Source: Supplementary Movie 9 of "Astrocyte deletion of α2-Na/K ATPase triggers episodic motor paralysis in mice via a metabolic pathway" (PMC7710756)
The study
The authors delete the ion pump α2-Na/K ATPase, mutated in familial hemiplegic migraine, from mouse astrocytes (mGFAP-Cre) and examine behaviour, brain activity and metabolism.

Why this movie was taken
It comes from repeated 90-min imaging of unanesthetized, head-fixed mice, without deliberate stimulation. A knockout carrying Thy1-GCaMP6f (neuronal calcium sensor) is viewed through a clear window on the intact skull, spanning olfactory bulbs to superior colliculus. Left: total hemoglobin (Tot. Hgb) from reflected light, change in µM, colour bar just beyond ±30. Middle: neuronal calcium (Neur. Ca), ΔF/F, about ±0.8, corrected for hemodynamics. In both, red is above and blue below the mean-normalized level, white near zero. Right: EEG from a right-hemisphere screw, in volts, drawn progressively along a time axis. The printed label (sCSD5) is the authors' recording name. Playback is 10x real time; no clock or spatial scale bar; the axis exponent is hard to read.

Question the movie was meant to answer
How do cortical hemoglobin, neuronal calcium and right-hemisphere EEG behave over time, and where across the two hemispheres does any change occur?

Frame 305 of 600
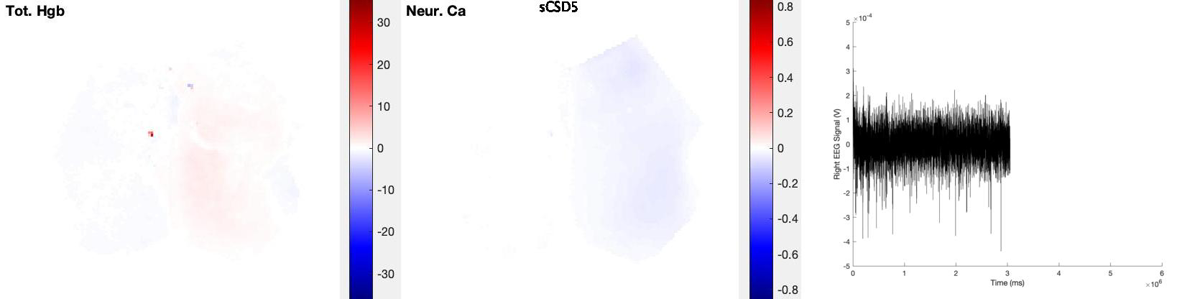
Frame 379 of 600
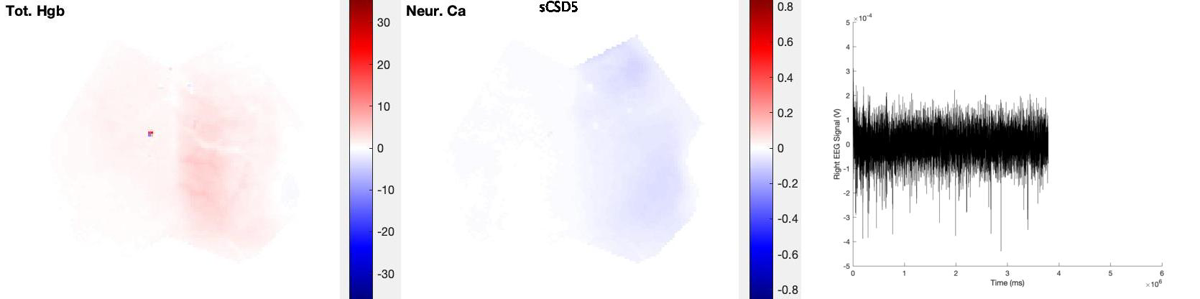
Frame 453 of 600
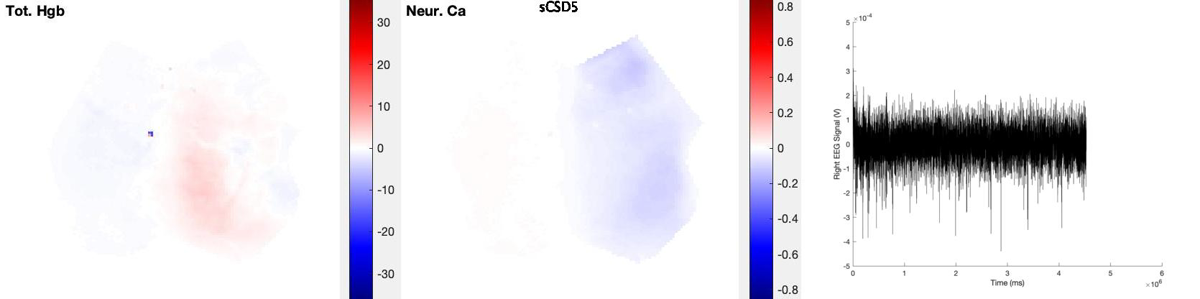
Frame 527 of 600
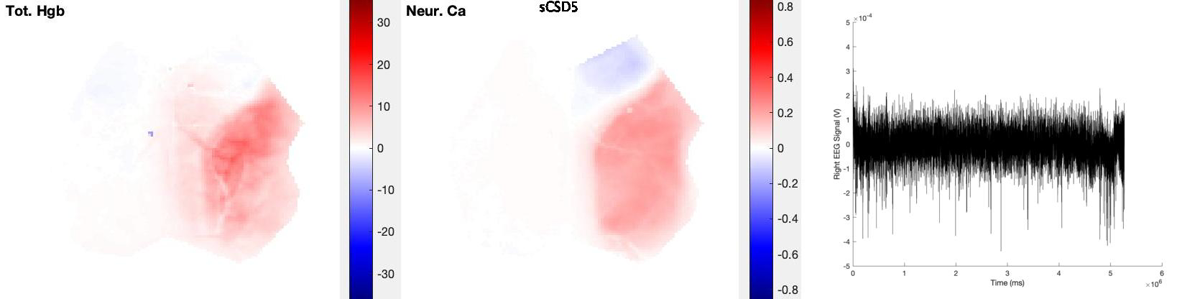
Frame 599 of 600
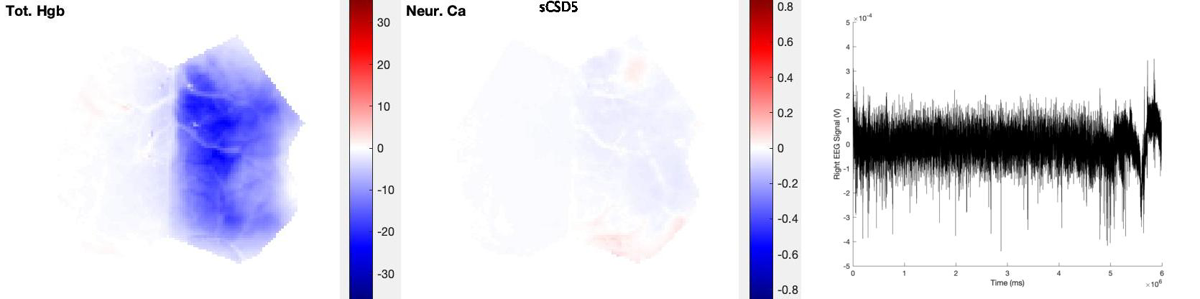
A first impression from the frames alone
A spreading depolarization-like wave crosses one hemisphere without deliberate stimulation. Seen: a small calcium rise at the posterolateral edge by frame 481 becomes a sharp-fronted patch at 497, fills most right cortex by 527-531 and reaches frontal cortex by 548; the left is not invaded. Hemoglobin rises, then falls deeply, and the EEG shifts negative. Established: slow contiguous spread with a slow potential shift and blood-volume reversal is characteristic of spreading depolarization, the likely basis of migraine aura. Inference: loss of astrocytic α2 lowered the threshold by slowing potassium and glutamate clearance. No control appears, and the origin may lie outside the window.

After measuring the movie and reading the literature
Spontaneous one-sided brain wave, already reported
A slow wave of nerve-cell calcium and blood-volume change crosses one side of this mutant mouse's brain with no deliberate trigger; it is real, and it is the source paper's own main imaging result.

The decisive tests, a DC-coupled potential and extracellular potassium in invaded cortex, cannot be run on this file. No control movie is supplied either.

What is seen is clear. Neuronal calcium first rises at the back outer edge of the right hemisphere at about 479 s, spreads as a curved front and reaches front inner cortex by about 560 s. It rises 0.24-0.57 dF/F in 4 of 4 right regions, against noise below 0.002; no left pixel rises by 0.1. Hemoglobin climbs with it and then falls to -8 to -21 uM. The right EEG dips about 0.15 mV near 558 s, then sits on a quieter positive plateau. The dip is small and comes some 78 s after calcium enters view, so it does not mark first invasion. The front moves at about 4.6 mm/min in two dimensions. By established knowledge this is a spreading depolarization.

A wave or its aftermath appears in 6 of 6 knockout recordings examined, all chosen by the authors for having one. Three come from this mouse; two were filmed from entry and their arrival maps match at r = 0.995. They are probably separate: left hemoglobin fluctuations do not match at the aligning lags and EEG details differ, although one left-calcium correlation (0.52) exceeded its null.

None of this is new. The source paper tabulates, plots and names this event in Fig. 3c and Supplementary Figs 7e and 8f, and reports no events in 81 control hours. Spontaneous, repeating back-to-front waves were also reported earlier in another migraine mutant. The first reader's mechanism, slow potassium and glutamate clearance, fits other alpha2 models but is untested here.

Two cautions. First, the eight-minute calcium fall and blood rise before the wave are not evidence of a warning sign. Data were detrended, and removing a line from a trace with a late wave must tilt the earlier part; the numbers agree. My check is built from the same trace, so it shows sufficiency only.

Second, fits along an image axis overstate oblique, curved fronts: a synthetic 5 mm/min wave reads 9.1 along the front-back axis. In 2 of 2 measured waves, from one mouse, the 2-D speed is 4.4-4.6. Whether this undoes the paper's claim that spontaneous waves are faster is open: induced waves were fitted the same way and not re-measured, and my front-back fits differ from the paper's (11.2 against 13.4; 15.9 against 10.4).

A screw- or edge-related origin is not excluded, although controls with the same implant had no waves.

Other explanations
1. Display, hemodynamic or motion artefact makes the wave: 0.01. Against: rise over 100 times the noise, coherent front, EEG change.
2. Seizure spread: 0.04. Against: speed and the quieter EEG after the trough; the paper saw one seizure in over 4000 mouse-hours. For: sharp EEG spikes at about 490-505 s.
3. Wave set off by the EEG screw or window edge in a sensitized brain: 0.15 as a contributor. For: screw is right-sided, 5 mm lateral; 2 of 2 fully filmed M3 waves enter at almost the same edge spot. Against: controls with the implant had none; sCSD3 and 4 are left-sided. Screw position in the image is unmarked, so untested.
4. Movies 9, 10, 11 re-cut one event: 0.04. For: near-identical arrival maps (5 and 7); left calcium for 5 against 6 gives r = 0.52 at lag 524, above its null of 0.35, and left hemoglobin for 5 against 7 gives 0.33, above its null of 0.25 but at lag 445, not 455. Against: left hemoglobin at the aligning lag is 0.29 (5-6, null 0.31) and 0.08 (7-6, null 0.12), where two halves of one region give 0.91; the EEG trough relative to the calcium wave is about 5 s later in sCSD5 than in 6 and 7, and EEG detail differs.
5. The slow fall in calcium and rise in hemoglobin before the wave is a biological warning sign: no evidence, 0.05. Detrending is sufficient, but raw data would be needed to exclude it.

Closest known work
PMC7710756 (source, opened): the same event with the same reading. Nothing of the submitted finding is left as new.
Nearest other paper, PMC6952313 (opened): FHM3 Scn1a L263V mice, 50 spontaneous CSDs in 601 h, all from visual to motor cortex. Same: spontaneous, repeating posterior-to-anterior route. Differs: other gene, electrodes rather than imaging. Left: only the measured closeness of two arrival maps in one mouse.
PMC3121757 (opened): FHM2 Atp1a2 +/R887 mice, induced CSD at 5.41 against 3.85 mm/min in wild type. Same pump; electrically induced.
PMC9392331 (opened): alpha2 knockdown or ouabain priming lets light or whisker stimulation trigger CSD. Relevant to hidden triggers.
PMC4967947 (abstract only): slowed glutamate and potassium clearance by FHM2 astrocytes.
PMC7262908 (abstract only): calcium imaging of induced CSD in Atp1a2 heterozygotes.

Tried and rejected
Pre-wave drift as a precursor: no evidence, detrending is sufficient, but that check is not independent. One event shown three times: disfavoured, with two correlations against, listed under rivals. Waves tied to run onset: 3 of 6 recordings are under way at frame 1 (sCSD1, 4, 6) and sCSD7 enters at frame 22, but sCSD5 starts at 479 s and sCSD3 later in its run, and embedded labels give several run numbers (1, 2, 4, 6); not claimed, since clip timing and light onset are unknown. EEG alignment in a check used a wrong axis origin, redone in a check. Colour inversion in a check ran out of memory, redone in a check. High right-hemisphere hemoglobin correlations reflect the shared wave shape. No paper found on axis-projected speed bias. sCSD2's movie was not opened. All 40 tool calls are used, so no further test could be run.

